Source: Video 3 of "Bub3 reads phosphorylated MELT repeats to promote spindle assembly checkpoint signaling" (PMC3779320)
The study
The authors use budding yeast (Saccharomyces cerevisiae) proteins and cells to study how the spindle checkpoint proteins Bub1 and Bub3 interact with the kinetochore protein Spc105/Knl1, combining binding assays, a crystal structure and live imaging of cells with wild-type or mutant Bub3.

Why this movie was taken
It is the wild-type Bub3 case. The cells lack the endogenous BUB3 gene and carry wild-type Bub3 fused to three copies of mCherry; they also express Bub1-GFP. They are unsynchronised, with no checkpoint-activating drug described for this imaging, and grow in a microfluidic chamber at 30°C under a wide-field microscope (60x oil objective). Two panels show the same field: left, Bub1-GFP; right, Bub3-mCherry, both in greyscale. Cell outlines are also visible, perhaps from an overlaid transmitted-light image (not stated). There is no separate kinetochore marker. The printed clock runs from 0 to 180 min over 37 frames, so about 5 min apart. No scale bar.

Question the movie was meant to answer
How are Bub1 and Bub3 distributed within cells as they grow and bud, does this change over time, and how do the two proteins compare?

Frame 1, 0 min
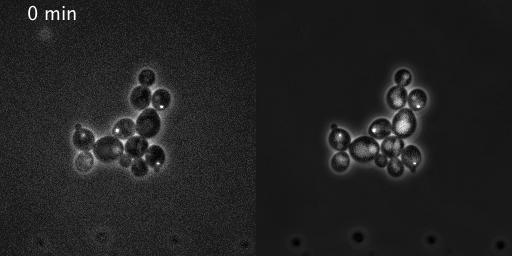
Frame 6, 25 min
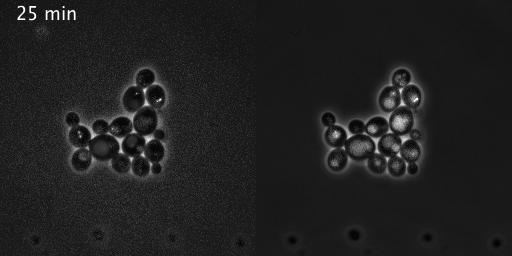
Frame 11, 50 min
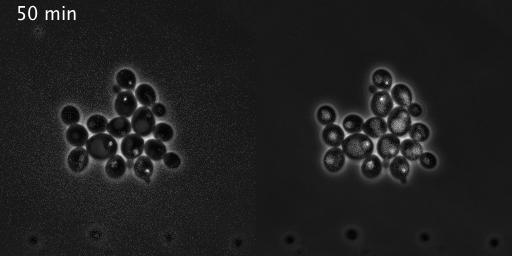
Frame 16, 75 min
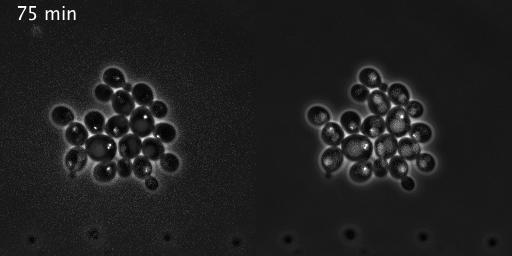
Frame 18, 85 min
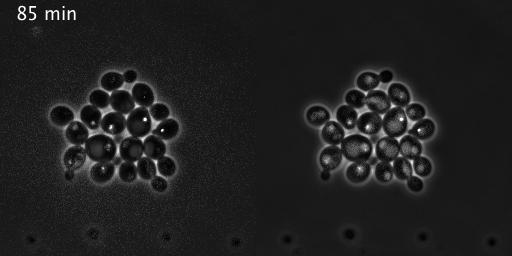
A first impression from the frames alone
Bub1-Bub3 foci can be present for roughly 15-25 min before a bud is visible. Seen: the top-right cell holds matching foci from 0 min and buds only at about 25-30 min; the left-hand bottom cell is bright from 55 min, with an assignable bud only around 80-85 min; the right-hand cell is bright from about 90 min and its bud is clear only at about 110 min. Established: bud emergence and the start of S phase are usually close in time, and centromere replication detaches kinetochores only briefly. Inference: recruitment may begin in late G1 or very early S phase, before any attachment problem in mitosis, or bud emergence may be delayed relative to replication in these cells. Buds above or below the focal plane would create a false lead.

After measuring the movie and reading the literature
Checkpoint proteins sometimes reach kinetochores before buds show
In 6 of 9 yeast cells that could be timed, the checkpoint proteins Bub1 and Bub3 formed a bright dot 20-35 minutes before a new bud could be seen, but in the other 3 the dot and bud came together, and the paper already states and plots the early arrival.

What cannot be answered comes first. The movies carry no replication, Whi5 or bud-site marker and no z-stacks, so whether Bub1-Bub3 loads in G1, in early S phase, or on time with budding merely late, is untested.

What is seen is narrower than claimed. Of the three named cells, two hold. The top-right cell has matched dots from the first frame and a bud at 25-30 min, a minimum because the movie starts with the dots present. The cell below the right-edge cell brightens at 90-95 min (Bub1 contrast 10, 30, 91 at frames 18-20) and shows a faint bud at 110 min, a lead of 15-20 min with ownership not certain. The left-hand bottom cell fails: its bud nose is visible at 55-65 min, as its weak dot appears, not at 80-85 min.

Across nine uncensored cells, 6 of 9 load 20-35 min before the visible bud and 3 of 9 load with it or after it. Without the two least certain cells it is 4 of 7. In Video 1 only 2 of 8 cells reach 15 min, median 6 min; the two movies do not differ significantly (p = 0.31). All were hand-picked and scored by eye, not blind. Bud size explains about 5-10 min, since buds become obvious within about 10 min.

The dots themselves are real kinetochore recruitment. In Video 1 Bub3 sits on a single-looking Mtw1 dot before budding in the eight scored cells. In Video 4, where Bub3 cannot bind phosphorylated MELT motifs, 0 of 12 cells show Bub1 foci (peak contrast 12-33), against at least 62 in 9 of 11 Video 3 cells. Against tidy separation, one of 8 measured Video 2 mutant cells reached Bub3 contrast 57, because diffuse nuclear signal also raises the measure. Leftover mitotic foci are unlikely: 7 of 7 well-tracked cells are dark before onset.

The best account is ordinary loading near G1/S with variable, partly late-detected budding (about 75%, inferred).

It is not new. The source paper states that Bub3 joins Mtw1 'shortly before budding and until approximately metaphase', agreeing with Gillett et al. 2004 (not available to read). Figure 5F plots Bub1 and Bub3 rising about 25-30 min before two of three marked buddings. Figure 5-figure supplements 1 and 2 add no timing. Only a small table of lead times is left, so interest is low.

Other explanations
(a) Bud present but hidden by size, halo or focus. For: several buds first appear as faint blurred discs. Against: outlines of peripheral cells are clean and buds become obvious within about 10 min. Needs z-stacks, not available. About 25% that it explains most of the lead.
(b) Budding delayed relative to replication in this strain or illumination. For: Video 3 median 20 min against 6 min in Video 1. Against: not significant (p = 0.31, n = 9 and 8). Untested; about 30%, compatible with the main account.
(c) Loading truly in G1 before S phase. Untested; about 15-20%.
(d) Foci left from the previous mitosis. Against: in 7 of 7 well-tracked cells Bub1 contrast is no higher than about 30 for at least two frames before onset, and in the 2 Video 1 cells followed from anaphase, Bub3 returned about 30 and 60 min later. Not excluded for the left-censored top-right cell. About 5%.
(e) Artefact or bleed-through. Against: 0 of 12 Video 4 cells show foci; in Video 1 the bottom cell's anaphase Mtw1 dots are bright without a matching Bub3 dot. Under 3%.

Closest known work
Nearest opened: PMC3779320, the source paper. Same strains, same movie, same finding in text and Figure 5F. Left as new: only a small hand-scored table of leads (9 cells, -5 to 35 min) and its spread.
PMC3679449 (opened): DDK is at kinetochores from telophase-G1 and drives early centromere replication; a pre-bud kinetochore event, but a different protein and no Bub1 timing in the passages read.
PMC2577889 (opened): centromere replication detaches chromosomes for 1-2 min; no Bub1-versus-bud timing in the passages read.
PMC8184001 (opened; abstract): removal of Bub1 and Bub3 in anaphase, the end of residence, not its start.
PMC2098806 (opened): Bub1 kinase and Sgo1; no pre-bud timing in the passages returned.
Gillett et al. 2004: NOT read (the id I tried is outside the open collection); known only through the source paper's citation.

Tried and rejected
Bud-to-anaphase time as a test of early loading versus late budding: read by eye in a few cells, inconsistent, some late buds never showed a nucleus; not used. Automatic onset for all cells: tracking slipped in 4 of the cells, scored by eye instead. Mother-versus-daughter grouping: no clear pattern by eye, no count made. Video 3 against Video 1 lead: not significant. Video 2 as a contrast control: only partly clean (one of 8 cells reached 57, and tracking lost the Mtw1 dot in two), so the negative control rests on Video 4.

